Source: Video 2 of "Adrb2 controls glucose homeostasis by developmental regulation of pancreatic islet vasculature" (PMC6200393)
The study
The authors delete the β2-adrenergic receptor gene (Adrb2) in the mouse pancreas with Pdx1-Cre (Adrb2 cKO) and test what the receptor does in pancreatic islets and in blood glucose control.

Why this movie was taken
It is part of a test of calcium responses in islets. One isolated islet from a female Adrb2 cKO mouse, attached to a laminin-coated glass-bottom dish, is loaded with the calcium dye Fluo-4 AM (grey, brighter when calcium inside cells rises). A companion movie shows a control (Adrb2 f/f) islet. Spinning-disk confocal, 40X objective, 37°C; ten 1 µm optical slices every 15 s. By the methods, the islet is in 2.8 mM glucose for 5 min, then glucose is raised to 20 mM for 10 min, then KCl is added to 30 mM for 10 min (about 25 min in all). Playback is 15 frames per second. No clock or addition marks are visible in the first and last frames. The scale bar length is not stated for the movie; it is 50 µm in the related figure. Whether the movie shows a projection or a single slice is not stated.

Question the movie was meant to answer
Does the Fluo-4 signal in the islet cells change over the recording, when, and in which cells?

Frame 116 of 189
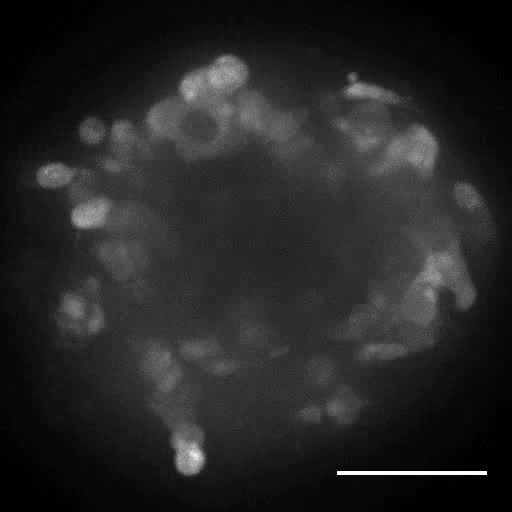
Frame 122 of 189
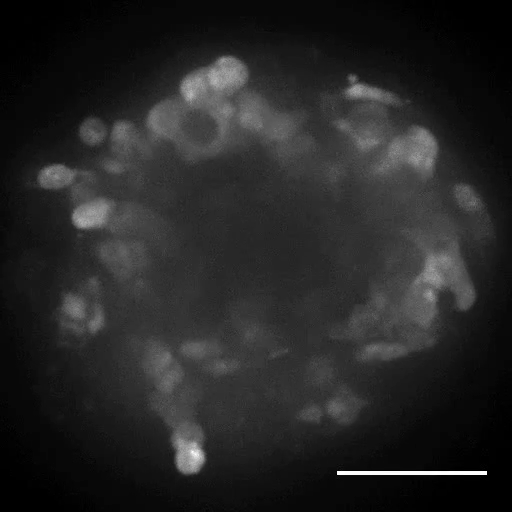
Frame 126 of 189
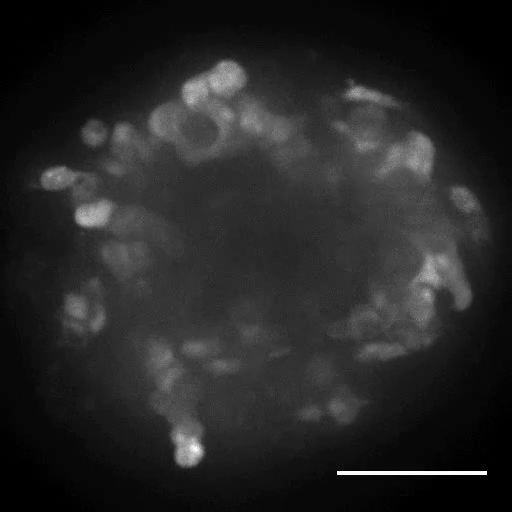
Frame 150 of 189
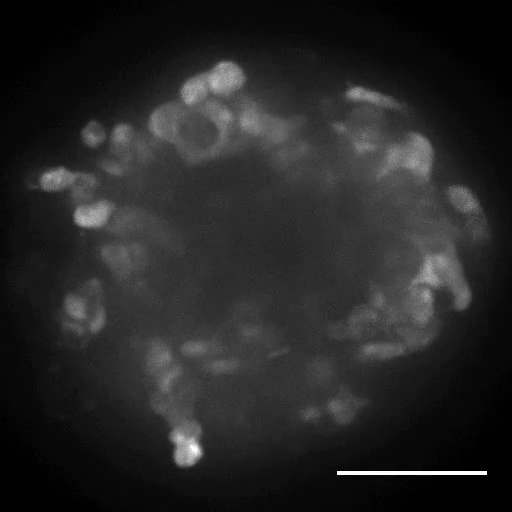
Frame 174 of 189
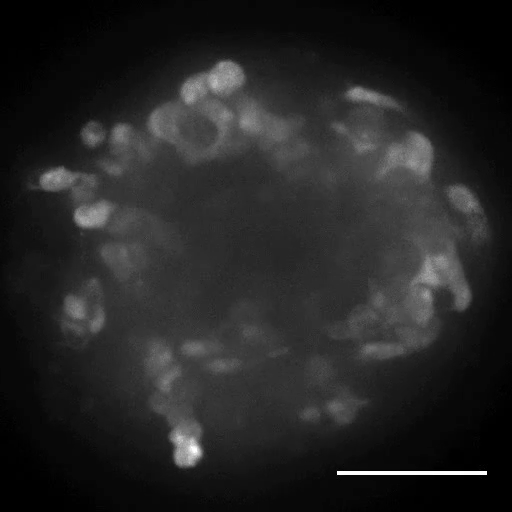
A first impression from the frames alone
No clear depolarization response, even to probable KCl. In the frames, no cell rises and holds after the second whole-islet shift. The typical gain peaks near 7%, tracks a contraction of about 2%, and then drains away. By established physiology, 30 mM KCl bypasses glucose metabolism and K-ATP channels and should raise calcium in healthy β cells within seconds; the notes record a strong KCl response in the companion control islet. By inference, the fault lies at or beyond calcium entry, or in cell health, dye reporting or delivery, and not only in glucose sensing. If it repeats across islets, embryonic loss of Adrb2 could have left β cells short of functional calcium channels, but one islet cannot show this.

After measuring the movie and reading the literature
Mutant islet barely responds; control brightening follows shrinkage
One mutant islet shows only a late, small brightening after potassium chloride, as the paper already reports, but the one control islet shown for comparison shrinks abruptly as it brightens, so part of the visible difference may be shrinkage rather than calcium.

β cells should raise calcium within seconds of depolarization by potassium chloride. The first reader saw no such response in this Adrb2 cKO islet. That is essentially right, and it is the published result.

What this movie cannot test should come first. It has no osmotic control, no second dye, no ionophore step and no viability dye, and it shows one mutant islet beside one control.

The file holds 95 time points, each shown twice, with two breaks that match the 5/10/10-minute protocol. At each break the view shifts and overall brightness changes, so levels cannot be compared across breaks. After KCl, 42 tracked spots stay flat for about 45 s, gain a median 9% and drain back, while their spacing shrinks 2.2%. None rises promptly. 'No cell rises and holds' is too strong: 8 of 42 gain at least 15% and stay near their peak, mostly dim cells that may be coming into focus.

The same measurement finds a prompt, large rise in the control, so it can detect one. But the control islet also contracts by 13-18%, depending on the method, at both additions and then re-expands. On average its brightness follows the inverse cube of size: aligned to baseline, 1.60 against 1.65 predicted for glucose and 1.66 against 1.83 for KCl. By spot, 16 of 28 and 31 of 45 lie within 15% of prediction. Concentrated glucose and KCl were added by hand, so a hyperosmotic plume is a possible cause, inferred only.

Several results count against that reading. Cells that shrank more locally did not brighten more; after glucose the relation was reversed (rho -0.53, n 19), and after KCl absent. At frame 48, 20 of 28 spots contained saturated pixels, and 7 were more than 15% above the prediction. Unsaturated, background-corrected spots fell below it early after KCl. Calcium-driven contraction is not excluded. I put shrinkage as the main source of this control's rise at 45%.

The paper reports diminished responses to glucose and KCl (Fig 3D,E), near-absent KCl-induced secretion (Fig 3A) and a 72% fall in Cacna1c (Fig 3F), restored after VEGFR2 blockade (Fig 4G). The channel-loss idea is thus already there, and its support comes from secretion and expression rather than this movie. The nearest other paper opened, on KIF5B loss, links reduced CaV1.2 to weak Fluo-4 transients.

Verdict: observation partly confirmed and already published; mechanism plausible but untested here. What is left is a caution, from one control islet, that size change should be checked before the gap is read as calcium.

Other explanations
1) Calcium-entry defect (paper). For: KCl-induced secretion nearly absent in cKO (Fig 3A), Cacna1c down 72%, n = 3 mice in Fig 3E. Against as a reading of this movie: the comparison islet changes size; mRNA is not current. About 70% true in some degree, and compatible with 2-5.
2) Calcium first, contraction second, so that missing contraction in cKO is a true phenotype. For: simultaneous in the control; brightness not tied to local shrinkage cell by cell. Against: average brightness adds little beyond densification, and the islet re-expands although KCl stays. About 30%.
3) Refocus hides a KCl step in cKO. For: view, brightness and visible cell parts change at 116, and up to 30 s may pass between solution changes. Against: no decay from a peak follows; the trace rises. About 10%.
4) Late or weak delivery in cKO. For: onset 45-100 s after the break, small contraction. Against: contraction at both steps suggests that some solute arrived. About 40% as a contributor; not testable here.
5) Poor health or loading. For: few bright cells, broad dim core; I found no viability or ionophore test. Untested; about 35% as a contributor.
6) Bleaching: a slow decline cannot hide a 40% step.

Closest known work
PMC6200393 (source, opened): same islet, same result, same proposed channel loss. What is left as new is only the measured size change of the control islet and its average relation to brightness.
PMC11549326 (opened by keyword): the nearest other paper. KIF5B loss in mouse β cells lowers CaV1.2 and glucose-evoked Fluo-4 transients; different gene, and its recordings end with KCl and ionomycin for normalisation, the dye check missing here.
PMC10380586 (opened by keyword): hypertonic medium shrinks corneal cells and also evokes calcium signals. It shows both can occur together; its widefield calcein signal FALLS with shrinkage, opposite to the sign I propose.
Not opened (abstracts only): PMC11581439, PMC10363123 (hypertonic shrinkage), PMC10952556, PMC8771564 (motion artefacts in heart imaging).
My searches found no islet paper on stock-addition shrinkage mimicking a Fluo-4 response; this is a limited search.

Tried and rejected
- Brightness jumps at 44 and 116 as calcium: rejected, view and brightness or focus change together.
- cKO late rise as a KCl response: median residue 2-3% after size correction; background choice changes the gain (core-subtracted 0.918->0.994, local-minimum 0.912->1.018). In cKO too, local shrinkage does not predict brightness (rho 0.12, n 42).
- Cell-by-cell densification test in the control: failed (rho -0.53 to 0.04).
- Control KCl peak with saturated cells left out and background subtracted: only 1.03-1.21 at 124-126 against 1.47-1.51 predicted, then 1.24-1.30 at 128 (1.36 predicted). This is below the cube law and unreliable early on.
- Local minimum/core-subtracted glucose peak 1.60 against 1.56 (n 7-8 only).
- 3-6-fold control rises after frame 46: normalised to a dark, out-of-focus frame.
- Half-max areas of isolated cells: 0-8 cells, too few.

